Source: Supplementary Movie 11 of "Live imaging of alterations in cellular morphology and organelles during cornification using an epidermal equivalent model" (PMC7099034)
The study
The authors grow a layered epidermis from normal human keratinocytes in culture inserts and use 3D time-lapse two-photon microscopy to follow cell shape and organelles as the uppermost granular cells turn into corneocytes (cornification).

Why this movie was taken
It compares a control model (left, siNC, negative-control siRNA) with a filaggrin-knockdown model (right, siFLG). Filaggrin is a protein whose monomers bind and condense keratin filaments. Blue is Hoechst 33258 (DNA, nuclei); green is CellTracker Green (cell shape); red is LysoTracker Red (acidic vesicles, including lysosomes). For each model the large upper image appears to be a view in the plane of the tissue and the strip below it a side (depth) view, with the outer surface at the top. The printed clock runs from 0 to 120 min; with 61 frames this is about 2 min per frame. Scale bars are drawn, but their length is not given in the available text. No individual caption was available.

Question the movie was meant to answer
Does lowering filaggrin affect how uppermost granular cells, their nuclei and their acidic vesicles change during cornification, including the timing?

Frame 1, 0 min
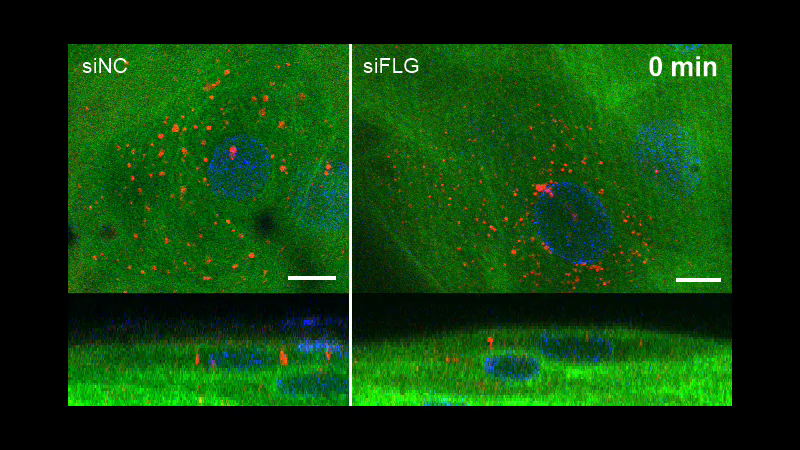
The uppermost granular keratinocytes are the last living layer of this epidermis, poised to become corneocytes. In normal epidermis, such a cell flattens, dismantles its nucleus and organelles, and cross-links a tough envelope beneath its membrane. Profilaggrin, stored in keratohyalin granules, is processed into filaggrin monomers that bundle keratin. Knocking filaggrin down therefore tests whether this bundling also influences the timing of shape change, nuclear loss and the fate of the acidic compartment.

Both focal cells still look pre-cornification: each retains a well-outlined nucleus, flattened in depth beneath the surface, and CellTracker fills the cytoplasm. LysoTracker marks discrete vesicles rather than the whole cytoplasm, so acid remains confined in organelles whose proton pumps are presumably still working. In the control cell these vesicles are fairly large and scattered; in the siFLG cell many are smaller, with several clustered against the nucleus. The siFLG nucleus is larger and oval, its Hoechst signal strongest at the rim, suggesting peripheral chromatin.

With one focal cell per condition, these differences could reflect maturation stage or focal plane rather than filaggrin loss. The informative changes will be vesicles losing their separate identity, nuclear Hoechst signal changing, and the cell thinning, and when each begins.

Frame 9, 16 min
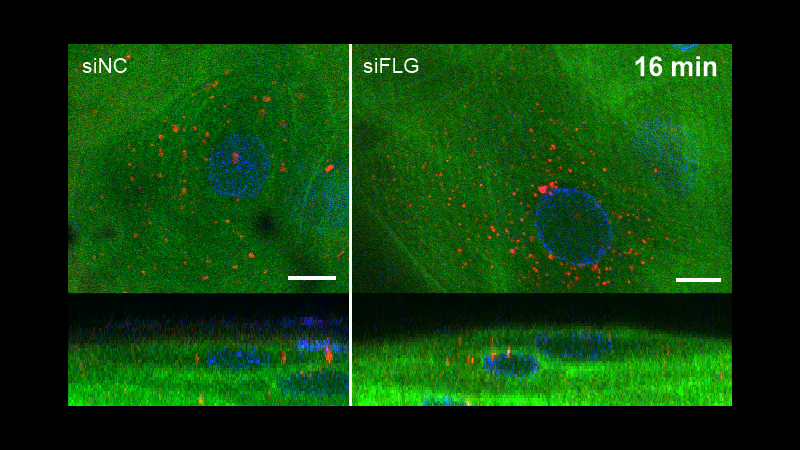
The control cell's acidic compartment is weakening while its nucleus and overall form persist. Its LysoTracker vesicles dim and shrink gradually, and many smaller ones drop below detection. The survivors keep almost the same arrangement, so the loss looks like fading in place rather than transport or clustering. Vesicles are probably losing their pH gradient through failing proton pumps or leaky membranes, though secretion or dye bleaching could contribute. A bright spot beside the neighbouring nucleus argues against uniform bleaching, and the focal nucleus stays in view, making focus drift a weaker explanation. No clear cytoplasmic LysoTracker rise accompanies the loss, so leakage of acid into the cytosol is unproven.

The siFLG cell keeps numerous distinct vesicles, including the cluster against its nucleus, with only modest rearrangement. Its Hoechst rim looks crisper around a darker interior, which could be chromatin reorganization or a slightly different optical section. Neither cell has clearly thinned, so the control may simply have started at a later stage.

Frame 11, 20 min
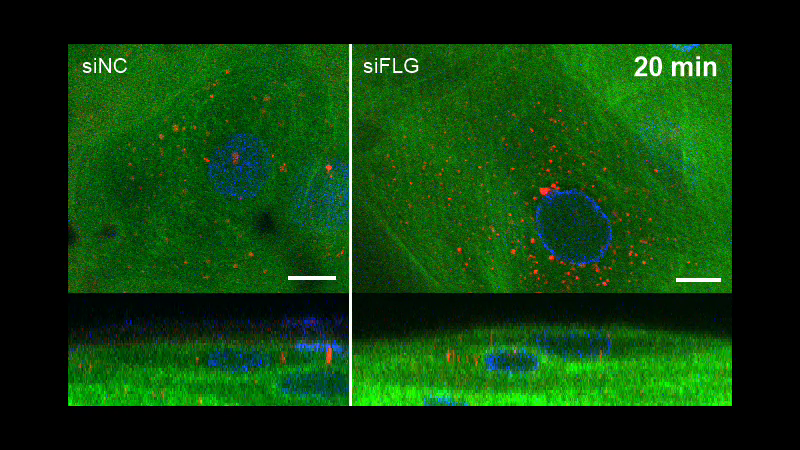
The control cell continues to lose its acidic compartment ahead of its nucleus. Its LysoTracker vesicles dim further, mostly in place, while the nucleus keeps its outline and granular Hoechst signal. Fading without obvious movement or pooling still fits failing acidification or leaky membranes, although these frames cannot separate the two. A neighbour's vesicle stays bright in depth, again arguing against bleaching alone. That neighbour's nucleus has become clearer in plane, however, so a slight focal shift may exaggerate the loss.

The siFLG cell still holds acid in many separate vesicles, including the perinuclear cluster, so most of its acidic compartment remains functional. Its Hoechst rim is sharper, but an adjacent nucleus fades from the plane at the same time; the sharper rim may therefore reflect a changed section rather than chromatin moving outward. Neither cell has clearly thinned in depth. The two cells are diverging in acid retention, but not yet in nuclear loss or flattening.

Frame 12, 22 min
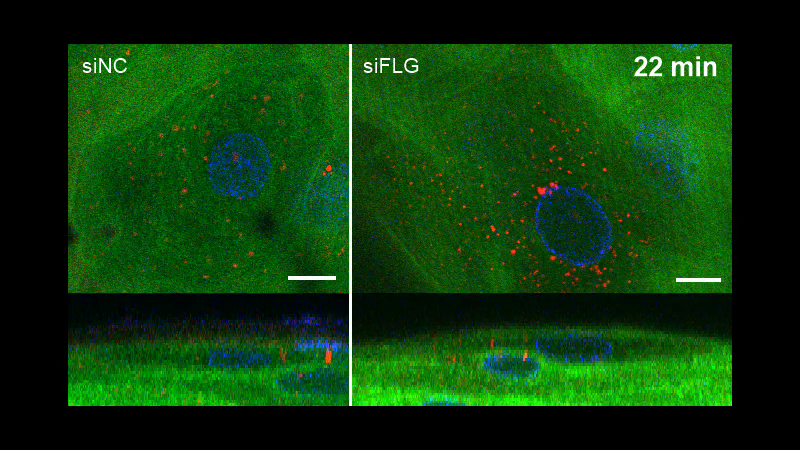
The siFLG cell shows the first sign of change in its cytoplasm while it still holds its acid. Its CellTracker signal falls by about 14% in two minutes, whereas the brighter cell beside it changes by only about 4%, and its layer also darkens in depth. Water entry diluting the dye, or dye leaving the cell, could do this. The surface and both nuclei shift slightly downward in depth and the neighbouring nucleus returns to view, so a changed section may contribute, but it does not easily explain a loss largely confined to one cell. LysoTracker stays in discrete vesicles, including the perinuclear cluster. The Hoechst rim is thinner and less intense, so its earlier sharpening is weak evidence for chromatin moving outward.

The control cell's acidic compartment keeps fading: the vesicle overlying its nucleus is weaker and the remaining ones are faint, while the nucleus keeps its outline and the neighbour's vesicle stays bright. Acid retention is still failing before any visible nuclear breakdown.

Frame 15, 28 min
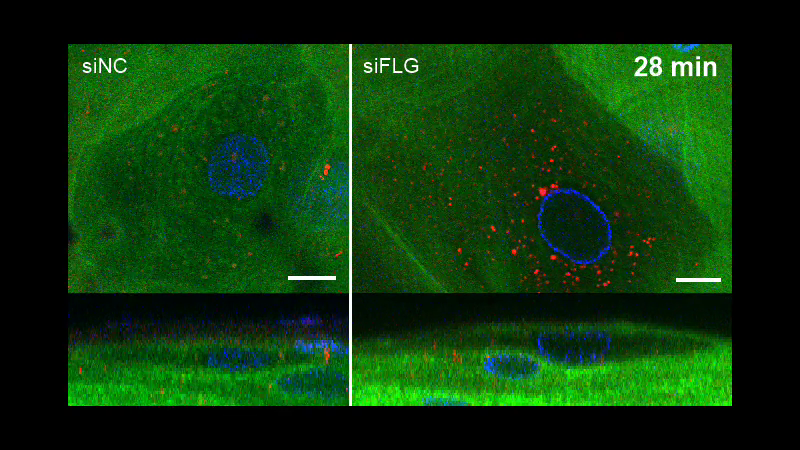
The siFLG cell enters a distinct pre-collapse state: its cytoplasm dims, the cell deepens and its nucleus becomes hollow. Its CellTracker signal has fallen by about a third since 20 min, most steeply by 24 min, while the brighter cell beside it is unchanged, so this is a change in the cell rather than in the section. In depth it becomes a dark lens about a quarter thicker than before. Its nucleus also tends to thicken as it narrows slightly in plane. Swelling with dilution of the dye fits best; in isolated mouse granular cells, bulk water rises early in this death process (PMC9102150). Dye efflux could add. Hoechst becomes strongly peripheral by 24 min and stays so, in plane and in depth. Acidic vesicles remain numerous, although part of the perinuclear cluster is weaker.

The control cell has lost most of its visible acidic compartment while its nucleus stays round and nearly unchanged in width; the neighbour's vesicles stay bright. Acid retention fails here before DNA loss or nuclear shrinkage. Its CellTracker signal also dims relative to its neighbours, more gradually, and a faint dark band appears at its depth.

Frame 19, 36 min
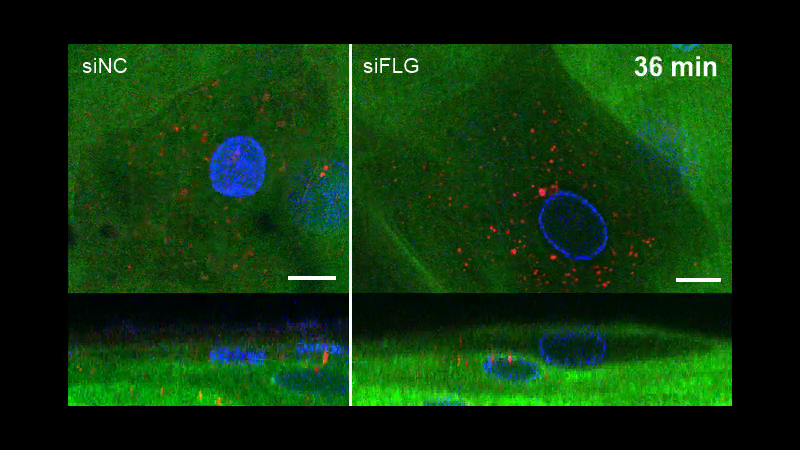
The control cell finishes dimming and then abruptly collapses. By 34 min its CellTracker signal is only half that of its neighbour, so it forms a dark lens between brighter layers in depth. Its nucleus narrows slightly as Hoechst sharpens at the rim and in an internal line. By 36 min the lens has closed, the nucleus is much thinner, and Hoechst, already rising at 34 min, fills it. Flattening probably crowds the chromatin, although easier Hoechst entry through a failing membrane could add; DNA is not yet being lost. CellTracker recovers, probably because dye concentrates as the cell loses volume, with some mixing from adjacent layers.

LysoTracker also rises about threefold across the control cytoplasm, within the collapsing layer itself, while the bordering cell stays level. Released vesicle acid or an acidifying cytosol could explain it; in mouse, uppermost granular cells turn rapidly acidic as they die (PMC10744242). A few faint vesicles brighten too, so some had persisted.

The siFLG cell holds its dark, thick, hollow-nucleus state. Its nucleus loses about 14% of its in-plane area since 28 min but stays deep, and many distinct acidic vesicles remain, some dimmer.

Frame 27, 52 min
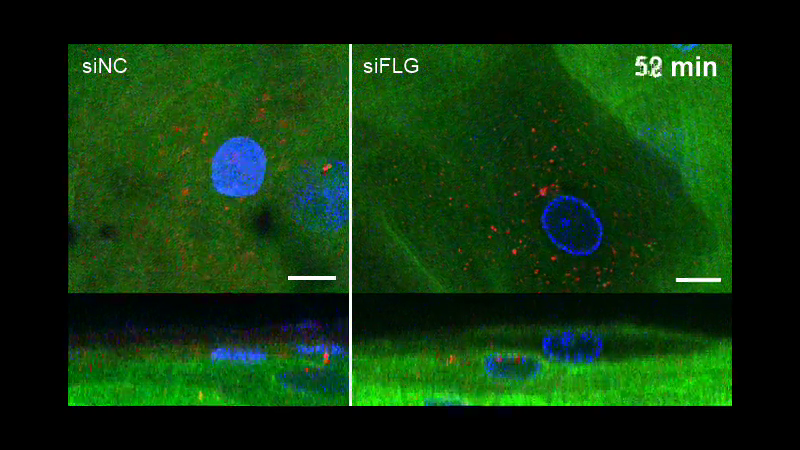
The control cell completes its collapse within a few minutes and then becomes almost static. Hoechst rises sharply by 38 min and plateaus in a nucleus about half its former depth, so DNA is retained; many of its pixels reach the top of the display range, which may hide later brightening and texture. Diffuse LysoTracker reaches about five times its pre-collapse level by 38 min and then holds, strongest in the flattened layer rather than above or below it. This favours lasting acidification or dye retention in the dying cytoplasm over overlap with other layers. Vesicle spots partly fade and barely move.

The siFLG cell stays in its pre-collapse state. Its nucleus is thickest around 36–46 min and keeps shrinking in plane, by roughly a tenth in each dimension, while small Hoechst foci appear inside the rim from about 44–46 min, suggesting gradual chromatin compaction. Vesicles dim in place, but many stay distinct. In two other films of this study, cells pass from this hollow-nucleus stage to collapse within about 10 min; this cell has held it for nearly 30. In one of them many vesicles also outlast collapse, so acid retention alone does not mark knockdown.

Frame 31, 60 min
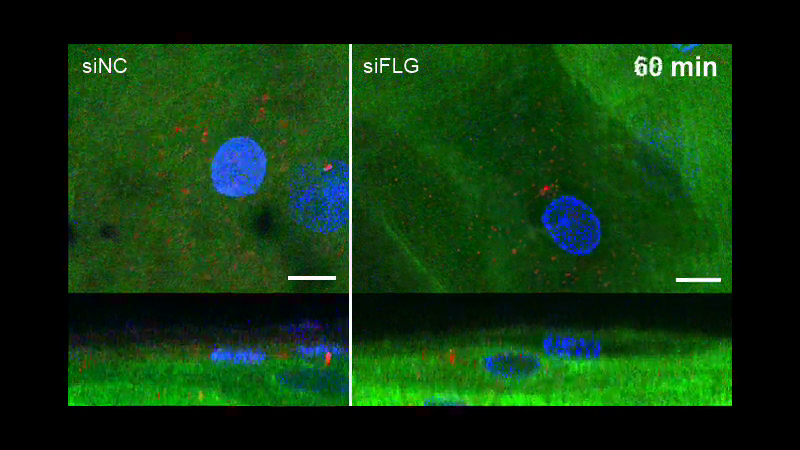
The siFLG cell now starts the collapse that the control cell began at about 34–36 min. Its nucleus loses about a third of its depth between 52 and 60 min and continues to shrink slowly in plane, by about 5% in each dimension. The dark lens of cytoplasm around it narrows too. The underlying nucleus stays at nearly the same depth, which argues against a simple focus shift. Hoechst spreads into the hollow interior from about 56 min and clearly fills it by 60 min. Flattening probably brings the chromatin-lined upper and lower faces of the nucleus together, though chromatin may also be redistributing.

Many LysoTracker vesicles fade in place, most steeply between 56 and 60 min, while part of the perinuclear cluster stays bright. Acid loss thus overlaps with flattening here, whereas the control lost most acid signal first. Vesicles leaving the section of a thinning cell could exaggerate this. CellTracker begins to recover, through dye concentrating in a shrinking cell, inclusion of brighter layers, or both.

About 30 min separate this cell's marked dimming from its collapse, against minutes in the control, so the lag is more than a later start. The control keeps its thin, DNA-filled nucleus.

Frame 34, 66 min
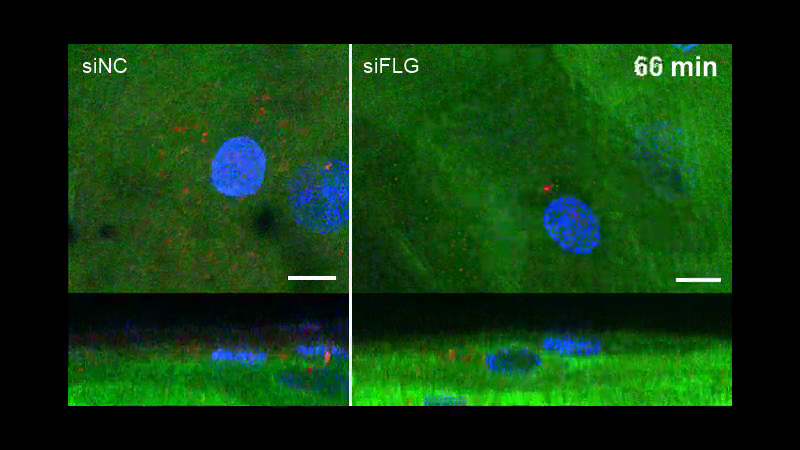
The siFLG cell continues its collapse, with its nucleus, cytoplasm and acidic compartment now changing together. Its nucleus thins further in depth while keeping nearly the same in-plane outline, and Hoechst fills the interior progressively until the peripheral rim barely stands out. This fits the chromatin-lined faces being pressed together, probably with some compaction; DNA is not yet being lost. The underlying nucleus stays at nearly the same depth, so the cell itself is thinning.

Most LysoTracker vesicles near the nucleus vanish quickly by 62 min, without visible pooling, and the rest fade more slowly. One perinuclear spot stays bright, so acid loss is uneven. Failing acidification or membrane rupture is plausible, but thinning could also carry vesicles out of the section. CellTracker continues to recover, but no separate LysoTracker rise fills the cytoplasm as it did in the collapsing control. Cytosolic acidification may be weaker here, or dye uptake and display settings may differ.

The control cell remains static, its thin nucleus still DNA-filled. The control needed only about four to six minutes for most of its flattening; the siFLG cell is still thinning ten minutes after it began.

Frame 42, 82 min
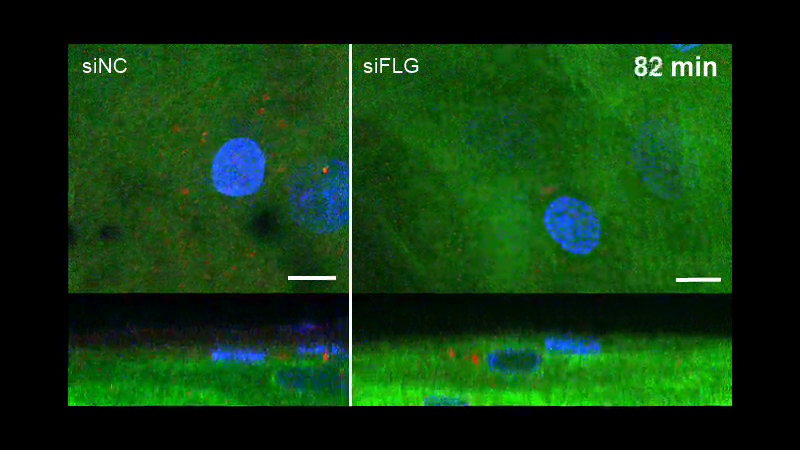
The siFLG cell loses its last strongly acidic vesicle and finishes flattening. The bright perinuclear LysoTracker spot drops abruptly to a faint smear between 66 and 68 min, then barely changes. Rupture or sudden loss of acidification fits this better than gradual fading, although the vesicle could also have left the section. Vesicles beside the underlying, still hollow nucleus remain bright in depth, which argues against general bleaching.

The cell's lens of cytoplasm thins and its surface sinks until about 72 min, when CellTracker recovery also levels off. Collapse has therefore taken about 15 min, several times longer than in the control. No diffuse LysoTracker rise accompanies it. The nucleus holds an almost fixed outline and becomes brighter in depth, so chromatin is probably compacting, perhaps with easier dye entry; DNA is still retained. Its in-plane Hoechst stays mottled and fluctuates with the section. A deeper nucleus showing faintly nearby fits a thinned superficial cell, though its signal fluctuates too.

The control cell stays nearly static, its LysoTracker spots a little weaker. The siFLG nucleus thus reaches a flat, DNA-retaining state without the control's even Hoechst fill.

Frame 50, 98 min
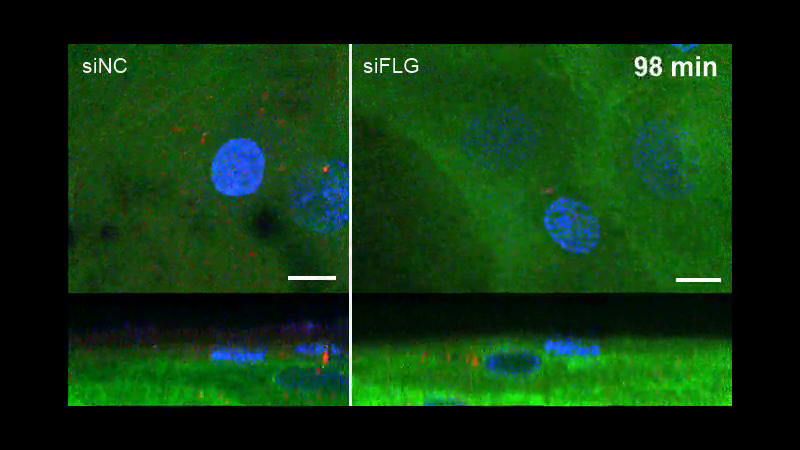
Both focal cells have reached a slow phase in which they keep condensed nuclear DNA without dismantling it. The control nucleus keeps its thickness and strong, even Hoechst signal, shrinking only slightly in plane, so DNA loss has not followed within about an hour of collapse. Its diffuse LysoTracker signal declines slowly along with CellTracker, which bleaching or dye loss could explain. In mouse skin, Hoechst kept rising for about 100 min after the calcium signal that precedes cornification, and disappeared only later (PMC5919969), so this delay is expected.

The siFLG nucleus also keeps its flattened shape, but its Hoechst remains mottled and swings in brightness between successive frames instead of changing steadily. Uneven compaction is plausible for the mottling; slight depth shifts probably explain the swings. Its faint LysoTracker smear persists without recovering.

Beside the siFLG cell, a neighbouring region loses CellTracker signal gradually and gains a sharper curved border. This could be a cell losing dye or changing its cytoplasm, but the accompanying shift, with deeper nuclei becoming clearer, makes a changed section at least as likely.

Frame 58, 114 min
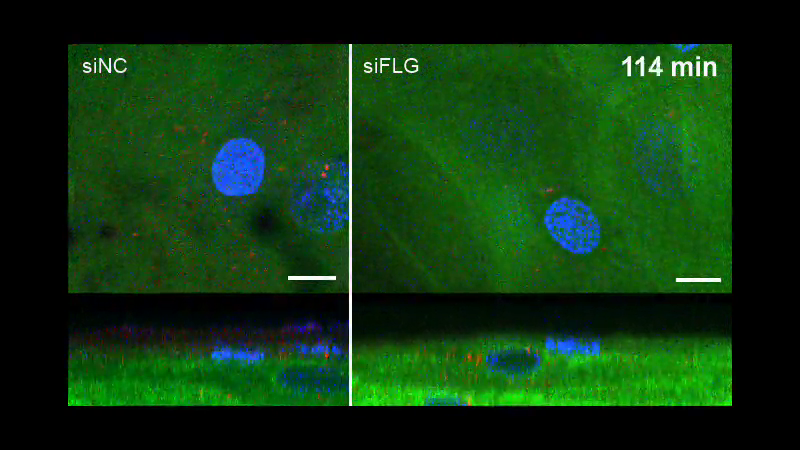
Both focal cells stay in the DNA-retaining plateau, with no new step toward nuclear removal. The control nucleus keeps its outline and thin profile, now nearly 80 min after its collapse. The siFLG nucleus keeps its size and flattened shape. Its Hoechst brightness and mesh-like texture rise and fall as the deeper nuclei fade and reappear, so section shifts explain these swings better than chromatin remodelling. Its faint LysoTracker smear persists without regaining strength.

The dark region beside the siFLG cell regains CellTracker contrast and its curved border blurs, so the earlier darkening was probably a changed section rather than a cell losing dye.

Less mature cells probably remain active. Beside the hollow underlying siFLG nucleus, LysoTracker vesicles stay bright and change arrangement. Next to the control cell, the bright vesicle drops out of the depth view at 104 min and returns by 108–110 min, while one or two spots persist in plane throughout, so it moves through the section without losing acid. It lies beneath a thin nucleus and above a hollow one, so it may belong to a deeper living cell. The focal cells' lack of acidic recovery is therefore probably specific to their advanced stage.

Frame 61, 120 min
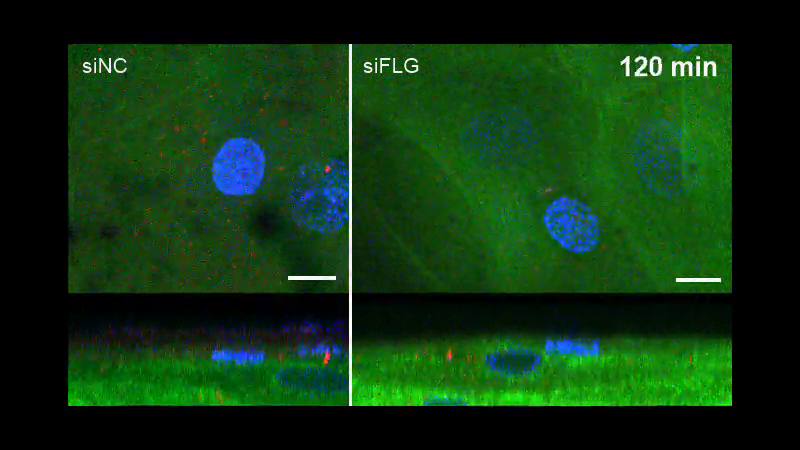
Both focal cells end the movie still holding condensed DNA, with no step toward nuclear removal. The control nucleus stays thin and evenly Hoechst-filled about 85 min after its collapse, while the siFLG nucleus stays flattened and mottled. Neither recovers its acidic vesicles, so nuclear flattening and DNA removal are clearly separate steps here.

Vesicles elsewhere remain acidic and mobile. Beside the control cell, two LysoTracker spots again appear as one by 116 min; similar pairs have already merged and separated, so overlap or a shifting section explains this better than fusion. The signal also leaves and re-enters the depth view. Beside the hollow siFLG nucleus, the closest vesicles leave the section while a farther one stays bright.

Overall, both cells dim, become dark lenses in depth and collapse, but the siFLG cell lingers about 30 min in the dark, hollow-nucleus state that the control leaves within minutes. It then takes about 15 min rather than about 5 to flatten, and never shows the control's diffuse LysoTracker rise. That is compatible with filaggrin-bundled keratin aiding rapid collapse. With one cell per condition, it cannot establish cause.

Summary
Uppermost granular keratinocytes become corneocytes by flattening and dismantling their organelles. Here both focal cells lose CellTracker signal and form dark lenses in depth, then collapse with condensed nuclei, but do not remove their DNA.

The control cell's acidic vesicles fade largely in place from 0 to 28 min. Its cytoplasm dims, most steeply to 34 min, then cell and nucleus thin abruptly from 34–36 min. Hoechst rises sharply by 38 min, and LysoTracker spreads through the cytoplasm to about five times its earlier level and persists.

The siFLG cell dims from 22 min and by 28 min is a thickened dark lens with a hollow, Hoechst-rimmed nucleus. It stays so until about 56 min, its nucleus shrinking in plane but remaining deep. It then flattens and fills with Hoechst from about 56 to 72 min. Many vesicles fade as this happens, and the last bright perinuclear one drops at 66–68 min; no diffuse LysoTracker rise follows.

Compaction probably drives the Hoechst rise, perhaps with easier dye entry. Both nuclei remain flat and DNA-filled at 120 min, while vesicles persist elsewhere, arguing against bleaching alone.

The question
The movie answers this partly. Filaggrin knockdown does not block dimming, flattening, nuclear condensation or acid loss, but in this cell it goes with slower steps. Unmatched starting stages confuse the movie clock, on which the siFLG cell collapses about 20 min later. Timed from each cell's own marked dimming, the siFLG cell spends about 30 min in the pre-collapse state. The control spends minutes, and two cells in other films of this study spend about 10 or less. Flattening itself takes about 15 min rather than about 5. Acid loss largely precedes collapse in the control but overlaps it in siFLG; another film shows many vesicles outlasting collapse, so this order is not a clear filaggrin effect. Slower compaction fits less keratin bundling, but there is one focal cell per condition and knockdown is not visible, so causation is unresolved. DNA removal falls outside the movie.

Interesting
1. Nuclei probably lose volume, not just height. The siFLG nucleus is nearly a quarter narrower at 52 min than at 0 yet no thinner, then flattens without spreading. This could mean water or protein leaves the nucleus. I am moderately confident, because depth resolution is limited. Measuring nuclear volume with a nuclear-localized fluorescent protein and a lamin marker would test it.

2. A dark cytoplasm around a hollow nucleus seems to be a normal stage before collapse. The siFLG cell loses about 40% of its CellTracker signal by 34 min while its brighter neighbour barely changes. It thickens by about a quarter, and the control darkens briefly too. Water entry is a good candidate, since bulk water rises early in the death of isolated mouse granular cells (PMC9102150); dye efflux is another. I am confident in the dimming, less so in its cause. A volume-independent dye ratio with a membrane marker would separate these.

3. The control's cytoplasm fills with LysoTracker at collapse, but the siFLG cell's does not. In mouse, dying granular cells acidify (PMC10744242), so knockdown might weaken this step. My confidence is low, because loading and display may differ between panels. A ratiometric pH sensor in many cells would test it.

